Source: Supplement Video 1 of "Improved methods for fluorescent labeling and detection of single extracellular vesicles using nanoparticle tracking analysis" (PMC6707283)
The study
The authors isolate extracellular vesicles (EV) by ultracentrifugation from medium conditioned by canine placental mesenchymal stromal cells and test indirect labelling of single EV: a biotinylated antibody to the EV surface protein CD9 (or an isotype control), then streptavidin-coated quantum dots (Qd655, emission about 655 nm). Samples are read by nanoparticle tracking analysis (NanoSight NS300, 488 nm laser), which films particles in Brownian motion in flowing liquid.

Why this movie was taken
To show raw camera views in light scatter mode (all scattered laser light) and fluorescence mode (500 nm long-pass filter). Footage is greyscale, in sections introduced by text cards; the first card names unlabelled EV from Dog 11. Which other samples follow is not listed in the caption; the text suggests CD9-labelled EV and free quantum dots, but this is unsure. Camera settings differ between modes (level 12–14 scatter, 15–16 fluorescence), so brightness is not directly comparable. Liquid is infused at 5 µL/min. No scale or clock is known.

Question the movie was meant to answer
What particles, if any, can be seen in each sample in each mode, and how do they look and move?

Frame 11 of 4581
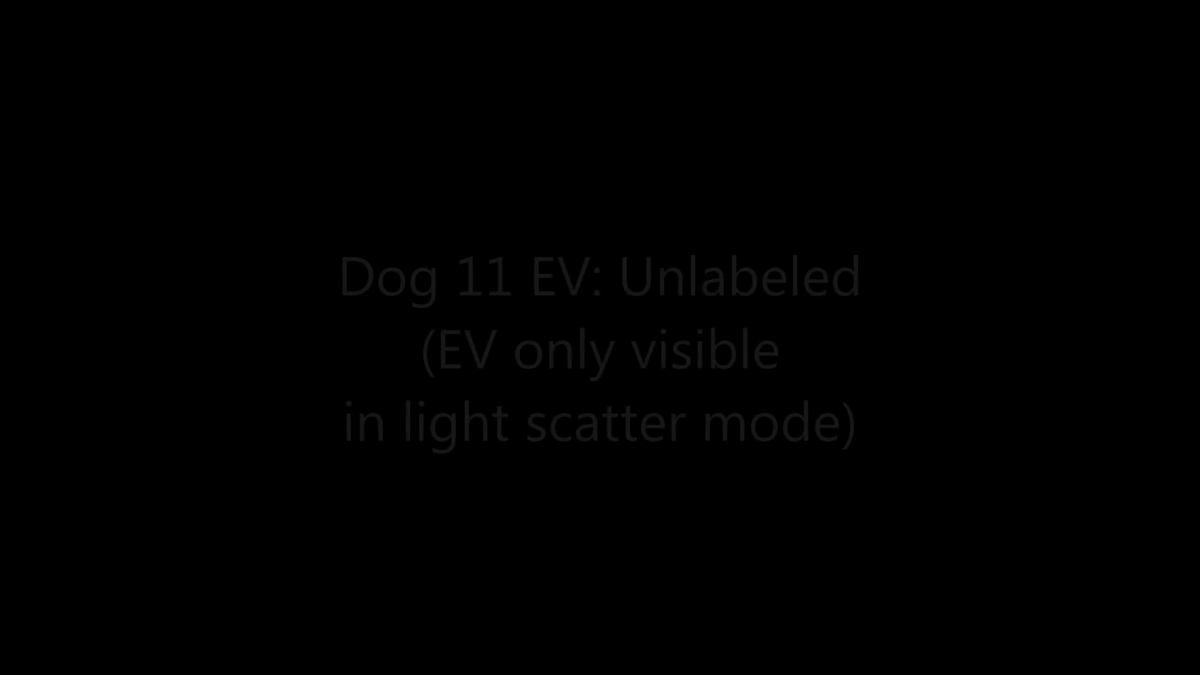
The system is a suspension of extracellular vesicles, membrane-bound packets that mesenchymal stromal cells from canine placenta released into their culture medium. In other cell types, such vesicles arise when multivesicular endosomes fuse with the plasma membrane or when the membrane itself buds outward. They carry proteins and RNA, and many display the tetraspanin CD9. Ultracentrifugation also tends to pellet protein aggregates and lipoproteins, so a scattering particle is not automatically a vesicle.

Each particle scatters laser light because its refractive index differs from that of the surrounding fluid. Water molecules buffet it into Brownian motion, faster for smaller particles, while the infused flow adds a shared drift. An unlabelled vesicle should emit little light beyond the 500 nm filter; a CD9-bearing one should gain a signal only when biotinylated antibody and streptavidin quantum dots bind its surface. Free quantum dots or aggregates could mimic that signal, which is why controls matter.

No vesicle is visible yet: the frame holds only a card introducing unlabelled Dog 11 vesicles and stating that they are visible only in light scatter. That is the authors' claim, and the coming footage should test it, setting the baseline for any labelled sample.

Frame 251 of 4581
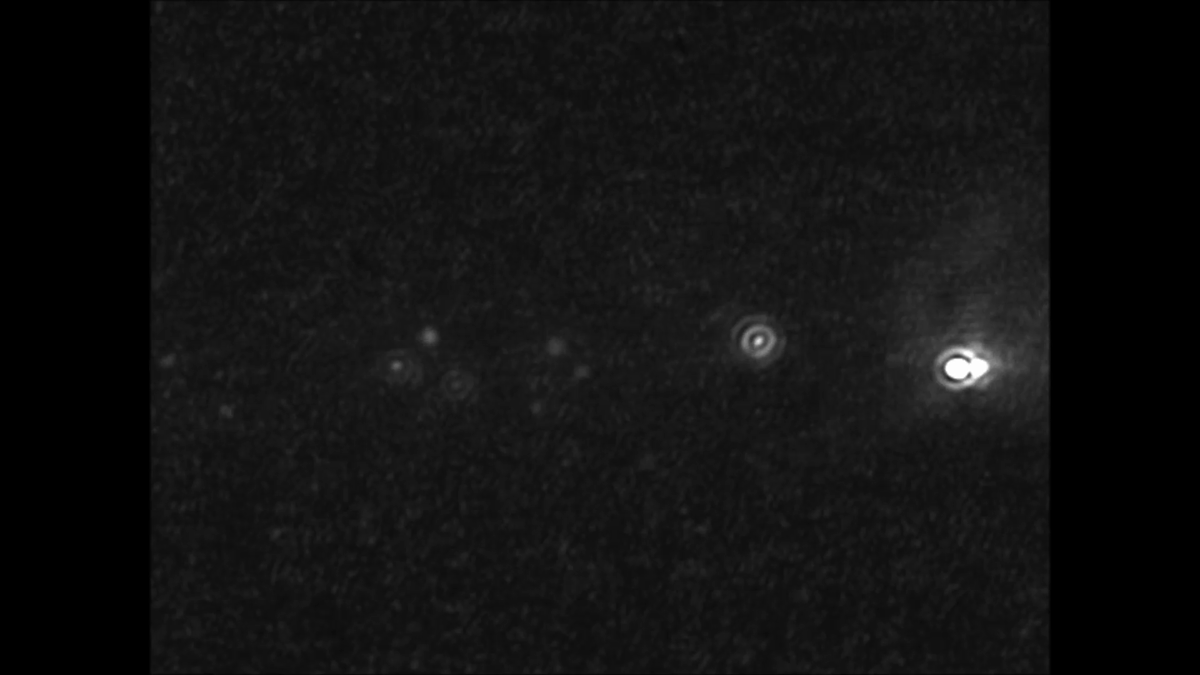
The unlabelled preparation now shows itself as a sparse, uneven suspension: about ten particles stand out in scattered laser light at once, most of them faint. They lie in a narrow band, probably because only those drifting through the thin laser beam are lit. For particles much smaller than the wavelength, scatter rises with roughly the sixth power of diameter, so modest differences in size, or in refractive index, could produce this wide range of brightness. The faint dots are plausible small vesicles. The ringed particles are probably above or below the focal plane, so their rings do not outline a membrane.

The saturated, two-lobed object far outshines the rest. Its lobes change place relative to each other while it travels, so it is probably two strong scatterers close together or a loose clump, whether of vesicles or of protein; scatter alone cannot tell.

Flow already dominates the motion: the saturated object and its ringed neighbour both advance about 5% of the field every 8 frames, with small, unequal sideways shifts. The mode is not marked here. Scatter is likely, but the authors' "only in scatter" claim still needs the fluorescence view.

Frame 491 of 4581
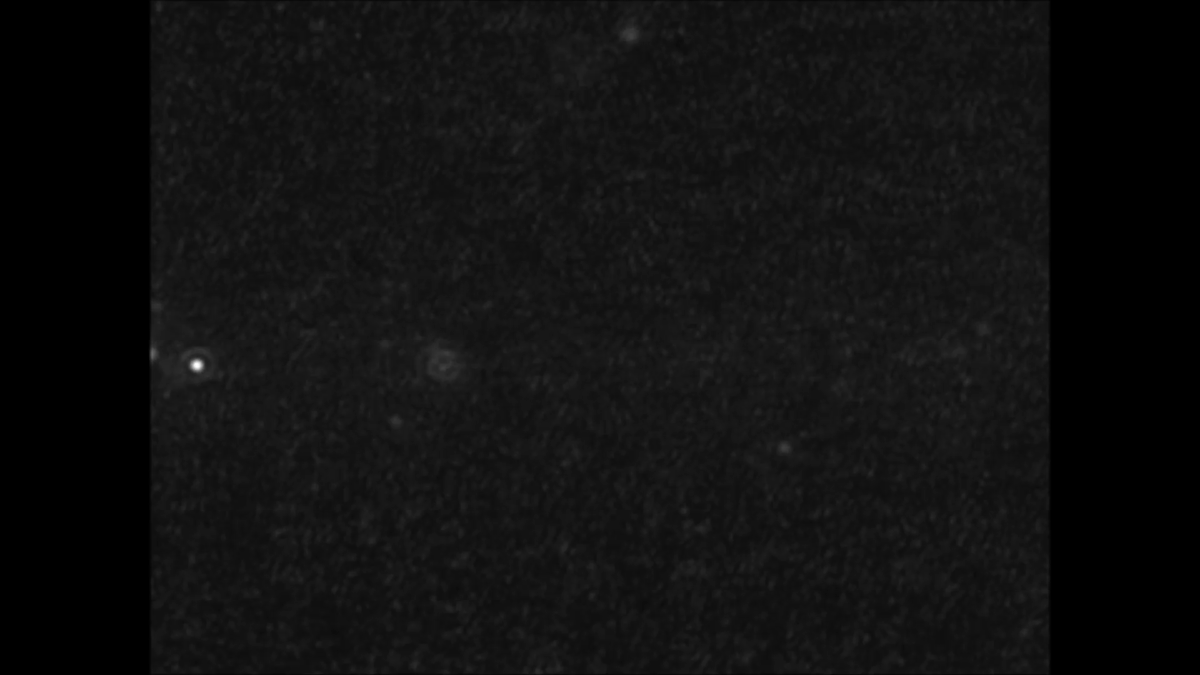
The infused liquid is carrying the vesicle suspension through the view, so the population is replaced while the particles themselves need not change. The recording is now marked as light scatter. Particles that can be followed, bright and faint alike, advance in the same direction by about a quarter of the field every 40 frames. A speed shared across such different brightnesses points to bulk flow, with Brownian motion superimposed; their small, unequal sideways shifts could reflect it.

The saturated object is gone within 40 frames, swept out downstream. Its two lobes lie slightly farther apart as it reaches the edge, so it may have been two particles travelling close together; a break-up is not needed. One trajectory changes from a bright point to a dim ringed disc, supporting the focal-depth explanation rather than a change in the vesicle.

Particles now also appear well outside the central band, so the earlier narrow-beam explanation was too strict. Fluorescence remains untested.

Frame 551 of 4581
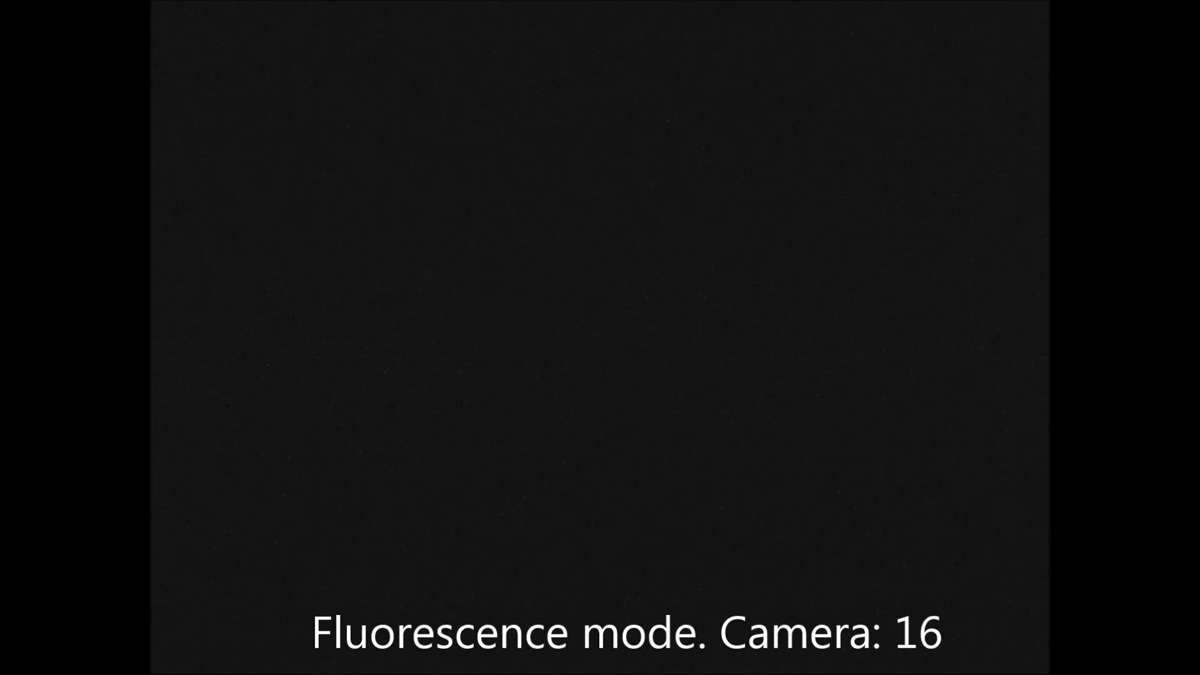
The unlabelled vesicles give no detectable fluorescence in this first view. When the recording switches to fluorescence mode, two strong ringed scatterers that lay well inside the field 8 frames earlier vanish against the faint background, along with their dimmer neighbours. Flow would have carried them only about 5% of the field, so they have not left. The 500 nm filter blocks the 488 nm light they scatter, which keeps its wavelength, so only light emitted at longer wavelengths can reach the camera. A vesicle may carry a few naturally fluorescent molecules, such as flavins, but probably too few to register.

This supports the authors' "only in scatter" claim, but sensitivity is not yet fully tested. The background rises in steps and reaches its highest level only at the end of the interval, so the camera was probably being raised toward 16 behind a caption that already read 16. A sparse sample could also leave one view empty by chance, and this mode cannot confirm that vesicles are passing. If the view stays dark, point signals in a labelled sample would more likely come from quantum dots, though not necessarily from dots bound to CD9.

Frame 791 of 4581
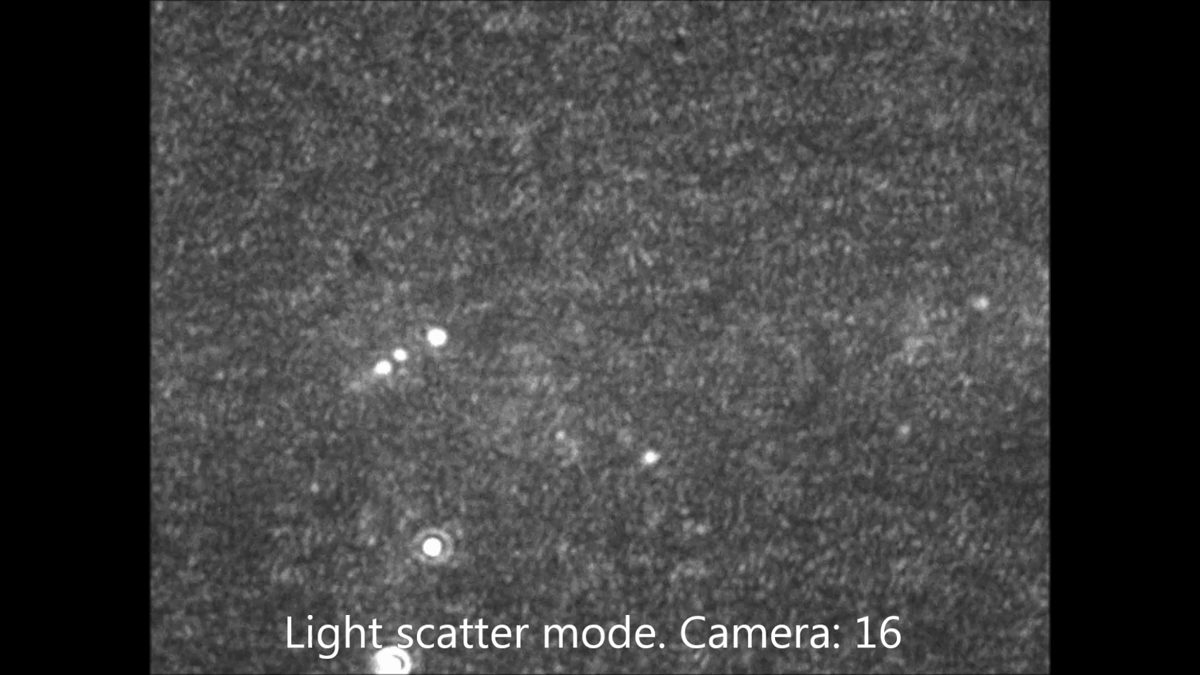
The unlabelled vesicles remain undetectable in fluorescence, then particles reappear once all scattered light is admitted. The fluorescence view stayed dark from frame 551 to 751. At the earlier drift, if flow continued, that is long enough for more than a full field of suspension to pass, so a chance gap in a sparse sample is now less likely.

The scatter view uses the same camera level, 16, so a lower setting cannot explain the dark view. It shows about eight distinct particles, and no new sample card was seen. This is not a positive control, however: scatter is far brighter than fluorescence, so weak emission could still be missed.

The grainy background is probably laser speckle, perhaps with light from particles too small to resolve, so its grains should not be counted as vesicles. Three bright particles lie close together in a line. They could be neighbours or a loose aggregate; shared motion over later frames would help distinguish these.

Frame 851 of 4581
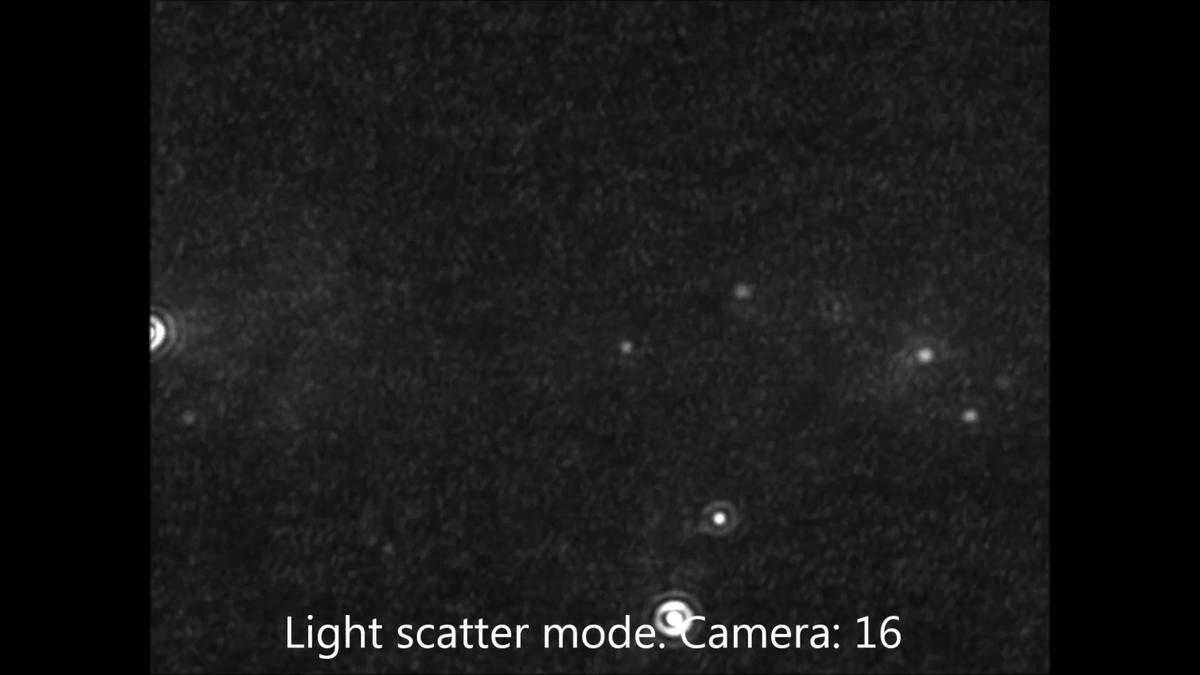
The flow carries the unlabelled particles downstream together while Brownian motion rearranges neighbours. The bright and ringed particles that can be followed advance by roughly a third of the field over 60 frames, close to the earlier drift. The three particles that lay in a line do not keep their spacing: they shift into a triangle, then the brightest pulls well ahead of a companion, while the third can no longer be picked out. They were therefore probably independent neighbours, not a bound aggregate. Unequal flow at different depths could also have separated them.

Individual particles cover between about 3 and 6% of the field every 8 frames, with no jump shared by all of them, so the flow is steady and the unevenness belongs to the particles or to their depth.

Particles and speckle brighten, then dim together, so the change lies in camera response, illumination or editing, not in the vesicles. It occurs under an unchanged "16" label, which weakens my earlier use of matching levels to rule out reduced sensitivity in fluorescence. Less saturation now reveals rings around the largest scatterer, and another strong scatterer enters upstream.

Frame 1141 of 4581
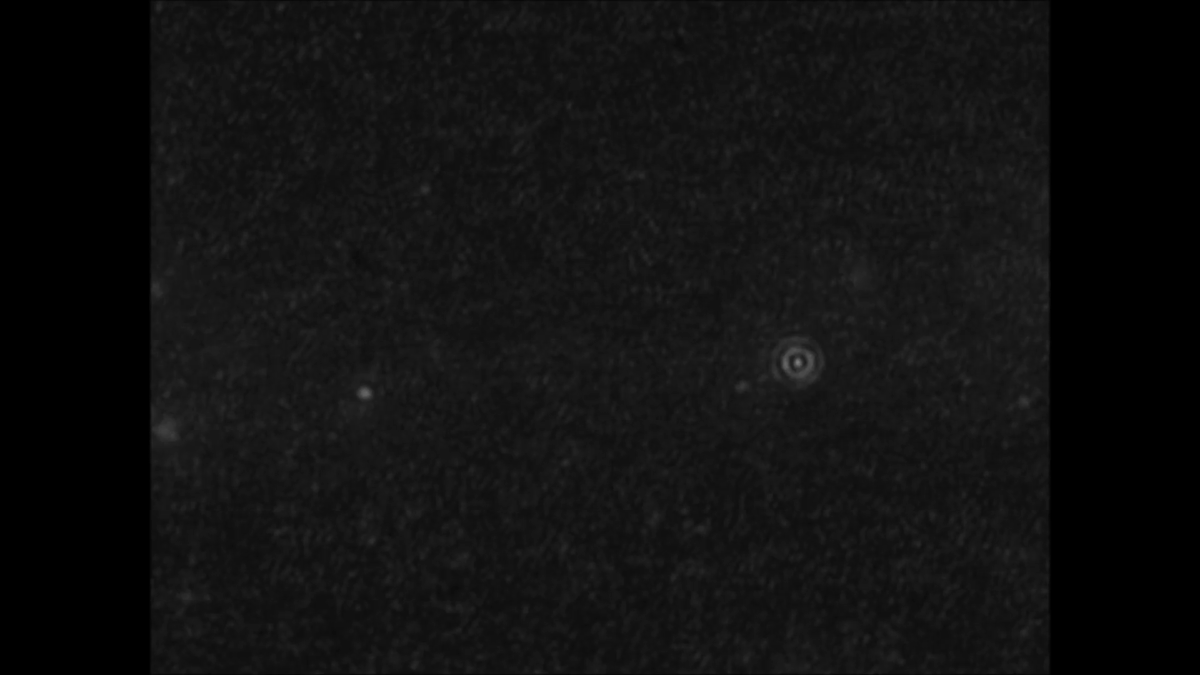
The flow keeps replacing the unlabelled population, while individual particles change in appearance as they cross, probably without changing themselves. One strong scatterer can be followed from the upstream edge almost to the downstream edge. It advances about a quarter of the field every 48 frames while fading from a saturated spot to a ringed disc, then to a stretched smear. Another ringed particle does the reverse, brightening as it travels. Changing depth relative to the focal plane and laser sheet explains both better than fusion or break-up would, so brightness at one instant is a poor guide to vesicle size.

Two bright particles meet. A softer one catches up with a compact one from about 11% of the field away, they overlap near frame 1065, and then they travel side by side, 2–3% of the field apart, for about 50 frames until they leave. Both centres stay visible, so they have not fused. Loose attachment is possible, but entering the same flow layer would also keep them together.

Several particles also shift sideways in the same direction, so the flow is probably slightly oblique; my earlier suggestion that Brownian motion caused such shifts holds only for their unequal part. The caption now reads 13, so the earlier dimming was probably this switch with a late label. It then disappears, leaving the final mode unmarked, though scatter is likely.

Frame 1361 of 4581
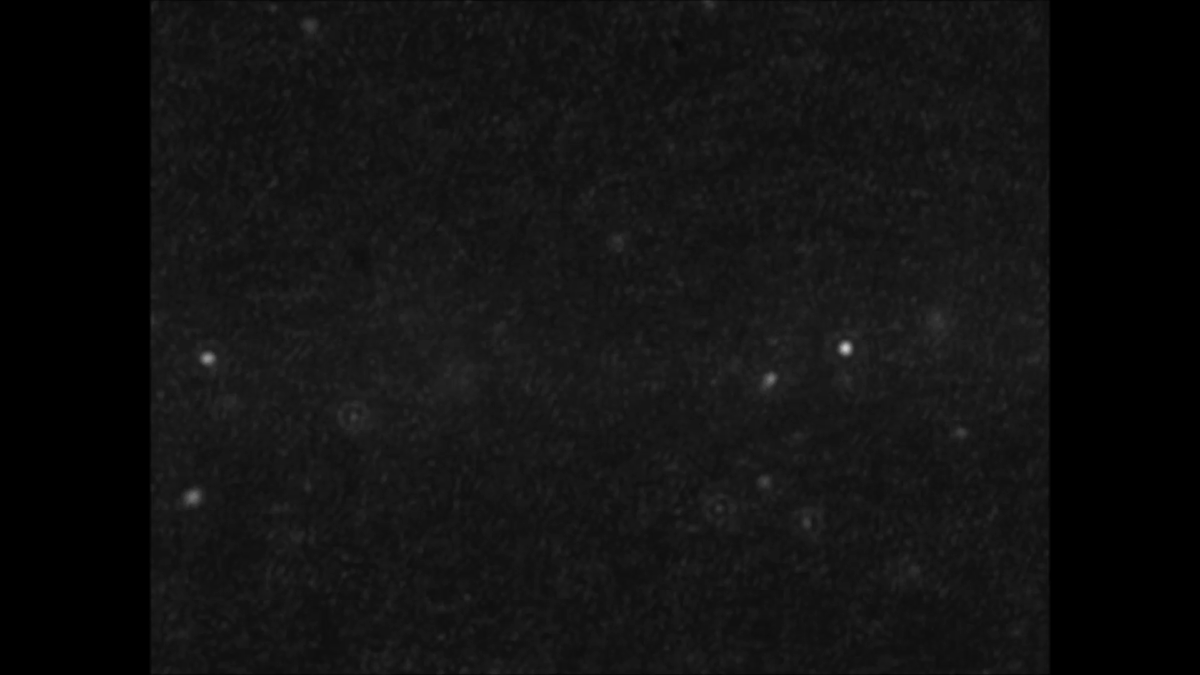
The vesicles now in view come from the same dog, but a card says they carry biotinylated anti-CD9 and streptavidin quantum dots. The antibody should grip CD9 where it protrudes from the vesicle membrane, and its biotins should capture the dots. The dots can absorb 488 nm light and emit near 655 nm, which would pass the 500 nm filter.

About a dozen particles appear, from bright points to dim ringed discs, much like the unlabelled ones. The mode is unmarked, but the speckle-like background suggests scatter, so brightness here says nothing about CD9. A quantum dot is probably too small to change a vesicle's scatter noticeably. Multivalent streptavidin could cross-link vesicles, yet no large clump stands out in this one view. The slightly higher count than before could reflect dilution or chance.

The card's claim that these vesicles show in both modes still awaits a fluorescence view. Because flow replaces the particles, separate recordings would compare populations, not the same vesicle.

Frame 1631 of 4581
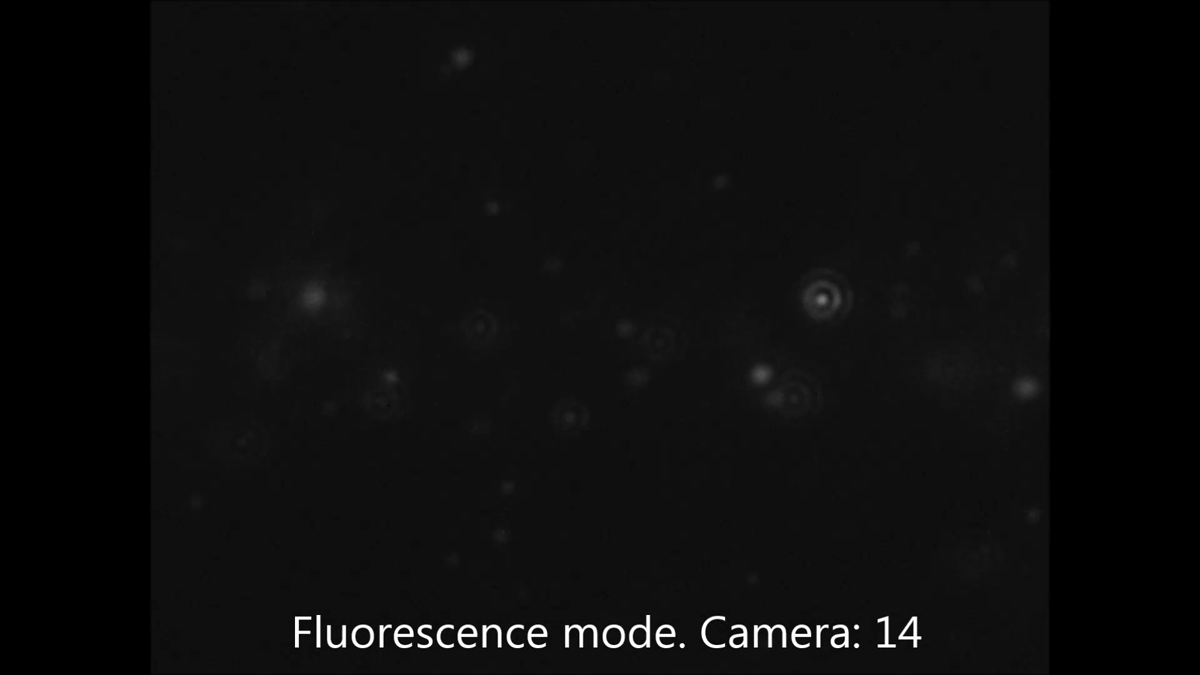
The quantum-dot-labelled vesicles now prove to scatter and to fluoresce as the same individual particles. About thirty at a time first drift past in scatter. Within 8 frames of the change to fluorescence mode, at least eleven of the fifteen strongest scatterers reappear as emitters a short step downstream, including the largest, which can be followed across the switch. My earlier claim that the two modes must compare different vesicles is therefore wrong.

This emission appears with the camera still at 13, before it rises to 14 and about twenty or more particles stand out. Equally saturated unlabelled scatterers vanished completely at the equivalent switch, so filtered laser light cannot be leaking through; the signal very probably comes from the dots. Loss of the speckle agrees.

The largest scatterer is also the brightest emitter, so it carries many dots, as a large CD9-rich vesicle or a cross-linked aggregate might. Among the rest, emission follows scatter only loosely. In placental vesicles labelled with antibody-bound dots, fluorescence was reported to rise roughly with surface area while scatter rises far more steeply with size [PMC4641874]. The weaker emitters fit vesicles with fewer dots. Only isotype and free-dot controls can show that CD9 binding is responsible.

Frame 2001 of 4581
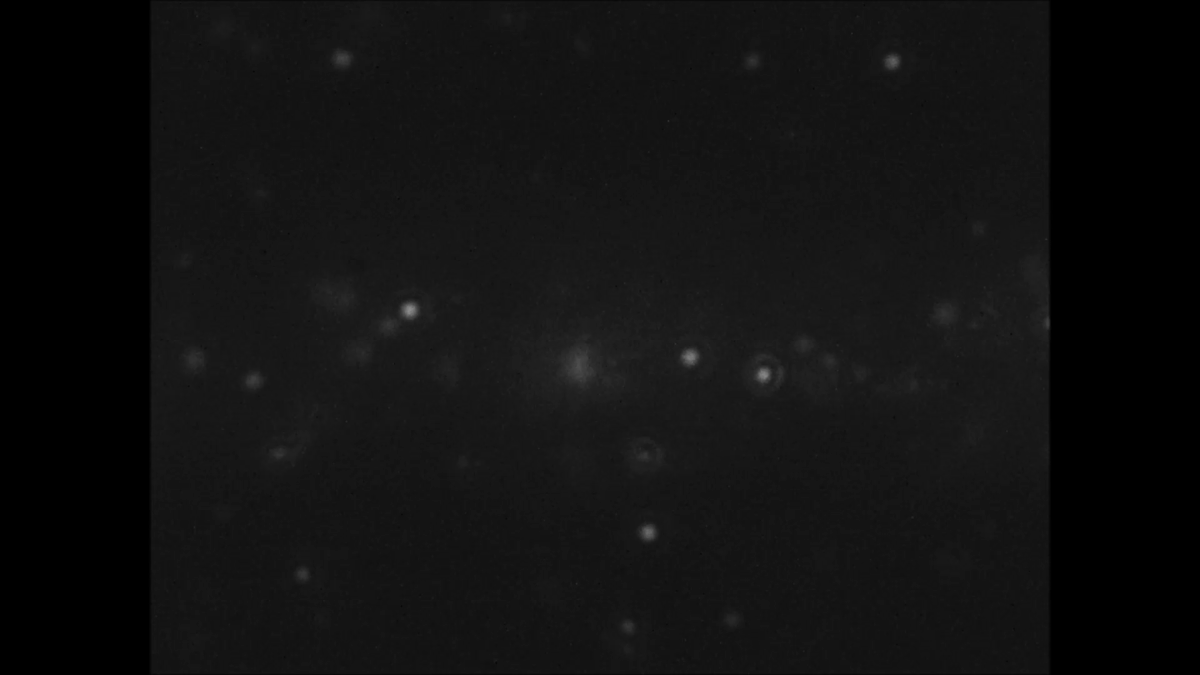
Quantum dots keep the labelled particles glowing as the flow carries them past, and about twenty-five show in each view, nearly as many as in this sample's scatter view. The camera level rises from 14 to 16, so the extra faint particles need not carry new label. Unlabelled vesicles stayed dark at 16, which strengthens the case that the dots emit this light; it still does not show that CD9 holds them there.

The brightest ringed particle keeps its rings for over 120 frames until it nears the downstream edge, so rapid bleaching is unlikely. Most particles advance about a sixth of the field per 60 frames, and the ringed one only about a tenth. That is roughly half the unlabelled sample's speed, but the same as this sample showed in scatter, so weaker flow or different playback in this recording is likelier than an effect of the mode. Sharper neighbours move faster than the ringed particle, and later a diffuse glow pulls ahead of a sharp point, probably because flow speed varies with depth. That glow could be one strongly out-of-focus particle or a cross-linked cluster. The mode label has gone, but the dark, speckle-free background suggests fluorescence continues.

